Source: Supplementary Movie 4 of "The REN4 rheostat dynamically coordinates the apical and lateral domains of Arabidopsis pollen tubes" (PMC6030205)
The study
The authors ask how tip-growing Arabidopsis pollen tubes keep the plasma membrane at the growing tip distinct from the membrane along the sides. They study the Rho-family GTPase ROP1, a WD40-repeat protein called REN4, and clathrin-mediated endocytosis, using mutants, live imaging and modelling.

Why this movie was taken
It is the wild-type control, to be compared with a matching movie of a ren4-1 mutant tube. A single pollen tube grown in vitro expresses CRIB4-GFP, a marker of active ROP1. One panel, one channel, shown in pseudo-colour; no colour key is printed, but blue is presumably low and yellow to red high signal. The label reads CRIB4-GFP (WT). The clock (min:sec) runs from 00:00 to 14:55 over 180 frames, about 5 s apart. Scale bar 5 µm. No drug treatment is mentioned for this movie.

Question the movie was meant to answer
How do the level and distribution of active ROP1 at the tip plasma membrane behave over time in a wild-type pollen tube, and how do they relate to its growth?

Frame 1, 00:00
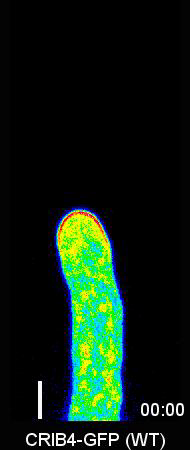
A pollen tube is a single cell that elongates only at its dome. There, exocytosis inserts membrane and soft pectin wall, and turgor stretches the new surface. ROP1, a Rho-family GTPase, marks where this happens. From other work, GTP-bound ROP1 promotes its own activation and, through effectors such as RIC3 and RIC4, controls calcium, F-actin and exocytosis. GAPs, GDI and endocytosis keep the active patch from spreading down the flanks. CRIB4-GFP carries the ROP-binding domain of RIC4, so it gathers on membrane where ROP1 is active, while unbound reporter stays in the cytosol. This wild-type tube sets the baseline for asking whether REN4 and clathrin-mediated endocytosis limit that patch.

At the start, the tube is already polarised. CRIB4-GFP forms a thin, continuous cap at the apical membrane, its strongest signal, which fades at the shoulders; the shank membrane shows no such line, so active ROP1 is confined to the dome. The reporter is also fairly abundant in the apical cytoplasm and patchy farther back, probably because organelles exclude it, so cytosolic brightness should not be read as ROP1 activity. The slightly bent shank suggests that the growth axis shifted earlier. One frame cannot show whether the tube is growing now; the strong cap suggests it is primed to.

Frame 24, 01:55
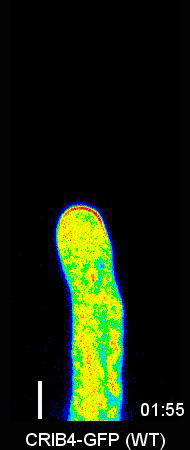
The tube runs through more than one fall and recovery of apical ROP1 activity while barely elongating. The CRIB4-GFP cap strengthens and reaches down one flank by 00:20, then collapses within about 10 seconds: at 00:25 it survives mainly on that flank, and by 00:30 it is gone. It is back by 00:35–00:40, weaker at the apex than on the shoulders, then sinks to a dim line by about 01:00. By 01:35 a strong cap has re-formed across a narrower part of the dome, and by 01:55 it leans toward one shoulder. This sequence fits self-amplifying activation followed by inhibition, perhaps through calcium, GAPs or endocytic removal, although a 5–10 second blink could also be a focus shift.

After the collapse, a reporter-poor zone appears just beneath the apex at 00:40, then fills in as the strong cap returns. Accumulated secretory vesicles probably exclude soluble reporter there; its later loss could reflect vesicle fusion or dispersal. Cytosolic signal rises behind this zone, but the thin cap alone probably cannot supply it, so redistributed cytoplasm or a focus change may contribute.

The tip advances only about 0.6 µm and becomes blunter, so a strong cap has not yet meant rapid growth.

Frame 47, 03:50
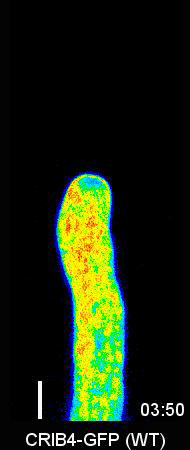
The tube now enters a growth burst as its apical ROP1 activity fades from a peak. The CRIB4-GFP cap is strongest near 02:15, extending farther down the shoulder it already favoured. It clears from the apex by 02:35, lingers on that shoulder, and is essentially gone by 03:10. Elongation creeps from 0.6 to about 1.4 µm/min while the cap is strong, then climbs from 02:50 to about 3.5 µm/min by 03:10, so the burst starts only 10–20 seconds after the cap has half faded. The new, narrower dome veers toward the favoured shoulder, suggesting that the displaced patch redirected exocytosis or wall softening.

Active ROP1 is not simply off during the burst: the opposite shoulder lights up briefly at 03:20 and again at 03:45. Around the second flash, elongation dips to about 2 µm/min, hinting that activity and growth trade off on a short timescale.

The reporter-poor apical zone returns as the cap fades and persists during fast growth. If it is vesicle-rich, vesicle supply is keeping pace with secretion. Behind it, bright cytoplasm concentrates centrally and then extends rearward, consistent with reverse-fountain streaming, perhaps including reporter released from the membrane.

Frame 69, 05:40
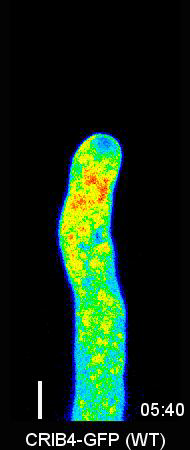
The tube sustains its growth burst with little active ROP1 at the apex. After the dip near 03:50 it elongates at a nearly steady 3 µm/min until 05:30, easing slightly by 05:40 and adding about 5.4 µm in all, while CRIB4-GFP forms only a thin, flickering line. The brief shoulder flashes seen by 03:50 did not build into another strong cap. One delayed ROP1 pulse now looks too simple an explanation for growth; weak activity probably suffices once vesicle supply and wall yielding are established. Fast membrane insertion might also dilute the patch.

Around 05:05 the line is clearest on one shoulder, and by 05:40 the tip has veered that way, again consistent with ROP1 steering, although the weak line by then favours the opposite shoulder.

The reporter-poor apical zone persists and deepens by 05:20, then shifts toward the turning side as brighter cytoplasm enters the other shoulder. A probable vesicle pool is thus being repositioned. Behind it, the funnel of bright cytoplasm advances with the tip, fitting reverse-fountain streaming. The shank dims, perhaps from cytoplasmic redistribution, bleaching or focus.

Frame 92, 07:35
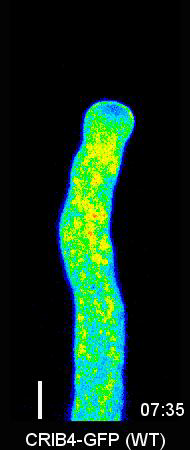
The tube keeps elongating, but its growth rate wavers and its growth zone changes width. It adds about 4.6 µm, averaging 2.4 µm/min: it slows to about 2 µm/min near 05:50, recovers to 3 µm/min by 06:40, then drops to about 1.8 µm/min by 07:30. The dome narrows until 06:20, then broadens and flattens, leaving a slight neck in the wall laid down during the narrow phase.

During the first slowdown CRIB4-GFP flares along the left shoulder at 05:55, then persists as a weak line on both shoulders and nearly absent at the apex through 06:30; it is traceable across the apex by 07:10. The flare produced no turn that way, so brief asymmetry poorly predicts steering. The line does not clearly spread as the dome broadens, so slower extension against continuing turgor is at least as likely a cause as wider ROP1 activity. Because the line still fades before the shank, lateral inhibition appears to hold.

The reporter-poor zone deepens at 06:20, spreads across the dome, then partly refills by 07:35, suggesting that the probable vesicle pool is shrinking or mixing with cytoplasm. The subapical cytoplasmic peak also disperses after 06:55, perhaps through altered streaming.

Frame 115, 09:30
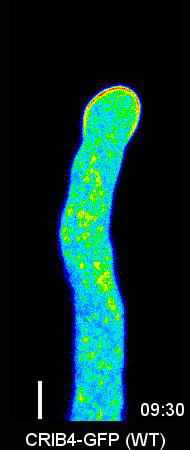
The tube slows almost to a halt while rebuilding a strong ROP1 cap. The apical CRIB4-GFP line first blinks: it is gone at 07:55–08:00, present at 08:05, gone at 08:10 and back at 08:15, switching within 5–10 seconds, too fast to exclude focus shifts. From 08:30 it strengthens steadily, spreads down both shoulders, and is intense by about 09:10. By 09:30 it runs down both flanks to the neck. Self-amplification has probably outrun inhibition within the dome.

Elongation briefly recovers to about 2.4 µm/min at 08:00, then falls below 0.5 µm/min by 08:50. Braking and cap building run almost together, with braking perhaps 10 seconds ahead, so falling secretion may have helped ROP1 accumulate, through less dilution or less delivery of inhibitor. In other Arabidopsis work, exocytosis is thought to bring the GAP REN1 to the apex, and moderately reduced exocytosis broadens active ROP1 (PMC5698331). The dome swells from about 7 to 8 µm, mostly before 09:00, and leans right.

The reporter-poor zone shifts right and fills in by 08:50, consistent with loss or dispersal of a vesicle pool. Shank signal falls too; membrane recruitment may contribute, but redistribution, bleaching or focus change are also possible.

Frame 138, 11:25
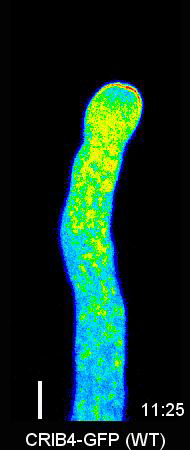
The tube stays nearly stalled, adding about 0.5 µm, while it dismantles its broad ROP1 domain and rebuilds a narrower one. CRIB4-GFP remains strong through 10:20 and keeps widening: from about 09:50 to 10:25 the line passes the left neck and runs a few micrometres along older wall, while on the right it ends near the neck. Exclusion from the shank is therefore leaky at this peak. Within 5 seconds, by 10:30, the cap clears from the apex, lingering weakly on the lower flanks. By 10:40 an intense cap is back at the apex and both near shoulders; it dips again at 10:50–10:55, then holds at the apex and right shoulder by 11:25 while the flanks stay weak. So strong, widespread ROP1 activity is not sufficient for rapid elongation. The collapse fits inhibition overtaking activation; GAPs or endocytosis may then keep the flanks clear, though this reporter cannot separate them.

Dome cytoplasm brightens just as the cap disappears, suggesting reporter release, but brightening then spreads into the shank despite the new cap, so streaming or focus probably contributes. A reporter-poor zone reappears beneath the new cap and deepens, probably as vesicles gather there, even though growth has not resumed.

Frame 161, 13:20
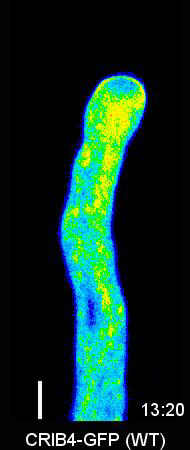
The tube starts growing again as its second strong ROP1 cap fades. CRIB4-GFP stays intense at the apex and right shoulder through 12:30, then weakens gradually, lingering on the left shoulder at 13:00 and reduced to a weak line, brightest on the right shoulder, by 13:20. Advance stays near 0.3–0.5 µm/min, apart from brief small rises, until about 12:30, quickens to about 1 µm/min by 12:50 while the cap is still clear, and reaches 1.5 µm/min by 13:20. Growth therefore rises in step with the fading, as it did before the 03:10 burst, rather than waiting for the cap to vanish. The new growth is mostly forward, so the cap's right bias has not clearly steered it.

The reporter-poor zone nearly fills by 12:05 under the strong cap, rebuilds from 12:40 and is deepest as growth resumes, consistent with vesicle accumulation. Bright cytoplasm gathers into a central funnel behind it, suggesting reorganised streaming.

In the shank, a reporter-excluding body sharpens by 12:40, about 35 µm behind the tip, and shifts roughly 5 µm tipward by 13:20. It is probably a vacuole: in other work the wild-type vegetative nucleus, which leads the sperm cells, lay 50–100 µm from the tip (PMC7529407).

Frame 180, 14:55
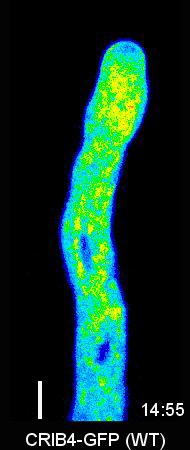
The tube completes another growth burst, its fastest in the movie, as apical ROP1 activity fades. Elongation passes 3 µm/min at 13:40, peaks near 4 µm/min around 13:50–14:00, then falls below 2 µm/min after 14:40. CRIB4-GFP lingers on both shoulders at 13:35, then leaves only a weak, flickering line that builds no new cap. Here again low activity accompanies rapid extension, perhaps because inserted membrane dilutes the patch or because secretion delivers inhibitors. The shank stays clear of any active ROP1 line.

The new tip is narrower than the swollen segment behind it, so the wall preserves the earlier slowdown as a bulge. That segment had swollen mostly before its ROP1 domain reached full width, so broad activity alone may not explain it. The reporter-poor zone is deepest during fast growth and shrinks as extension slows, consistent with a vesicle supply that rises and falls with growth.

Two reporter-excluding bodies now occupy the shank, roughly 28 and 41 µm behind the tip. The first moves tipward, stalls near the bend and slips slightly back; its changing outline and brighter inclusions favour a vacuole over a nucleus.

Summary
A pollen tube grows by secreting membrane and soft wall at its dome, with active ROP1 marking the site. Self-amplification builds the ROP1 patch, and inhibition and endocytosis are thought to limit it. In this tube the CRIB4-GFP line kept returning to the dome membrane but changed greatly in level and width, at times vanishing (00:30, 03:10, 08:00, 08:10). Strong caps were present at 00:00–00:20, 01:35–02:30, 09:00–10:25 and, with a brief dip near 10:50, from 10:40 to 12:30. Advance was slow during these caps, almost stalled during the last two. Cap fading toward 03:10 and 13:20 accompanied growth bursts of about 3.5 and 4 µm/min, the first continuing for minutes with only a weak, flickering line. The losses at 00:30 and 10:30 instead led to new caps without a burst, so losing the cap does not by itself start growth. Altogether the tip advanced roughly 23 µm. A reporter-poor apical zone, probably vesicle-rich, was prominent during fast growth, and the dome widened from about 7 to 8 µm as growth slowed around 07:00–09:00.

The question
The movie answers partly. In this wild-type tube, active ROP1 is mostly confined to the dome but fluctuates irregularly rather than holding steady. The confinement is strong but not absolute: the line usually fades at the shoulders, yet at its broadest (about 10:00–10:25) it runs a few micrometres past the neck on one flank, then withdraws. Its relation to growth is inverse. Strong caps go with slow growth (11:25) and weak lines with fast growth (03:20, 13:50), and the two change almost together: each burst came 10–15 seconds after the cap had half faded, and the 08:20 slowdown slightly preceded the new cap. The movie therefore gives no clear evidence that activity leads growth by a fixed delay, and sideways cap bias predicts turning inconsistently. The pseudo-colour scale, focus and some dimming limit comparison of absolute levels, though late caps about as strong as the one near 02:15 argue against bleaching as the main cause. Without the mutant, the movie cannot show whether REN4 or endocytosis provides the confinement.

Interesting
First, the cap often clears at the apex before the shoulders or flanks (00:40, 02:35, 05:55, 10:30, 13:35). Inhibition or dilution by secretion may be strongest at the pole. I am moderately confident of the pattern, not the cause. Kymographs of CRIB4-GFP with a general membrane marker, a calcium sensor and labelled REN1 or clathrin could separate these explanations, and the general marker would also show whether 5–10 second blinks are real.

Second, the reporter-poor zone deepens during fast growth and fills in some strong-cap stalls (09:10, 12:05). It may be a vesicle pool whose supply helps set growth rate. The association has exceptions, since the zone also appears during stalls at 00:40–01:15 and 11:00–11:30, and its identity is only probable. Imaging RabA4 vesicles with a soluble red protein, then mildly inhibiting actin or exocyst, would test this.

Third, the wall keeps bulges and necks, so past growth states are written into tube shape. The swelling formed as growth slowed, mostly by 09:00, and did not enlarge under the broadest ROP1 caps that followed. Continuing turgor during slow growth is therefore at least as good an explanation as wide ROP1 activity. Tracking wall displacement and pectin stiffness while locally activating ROP1 would distinguish them.

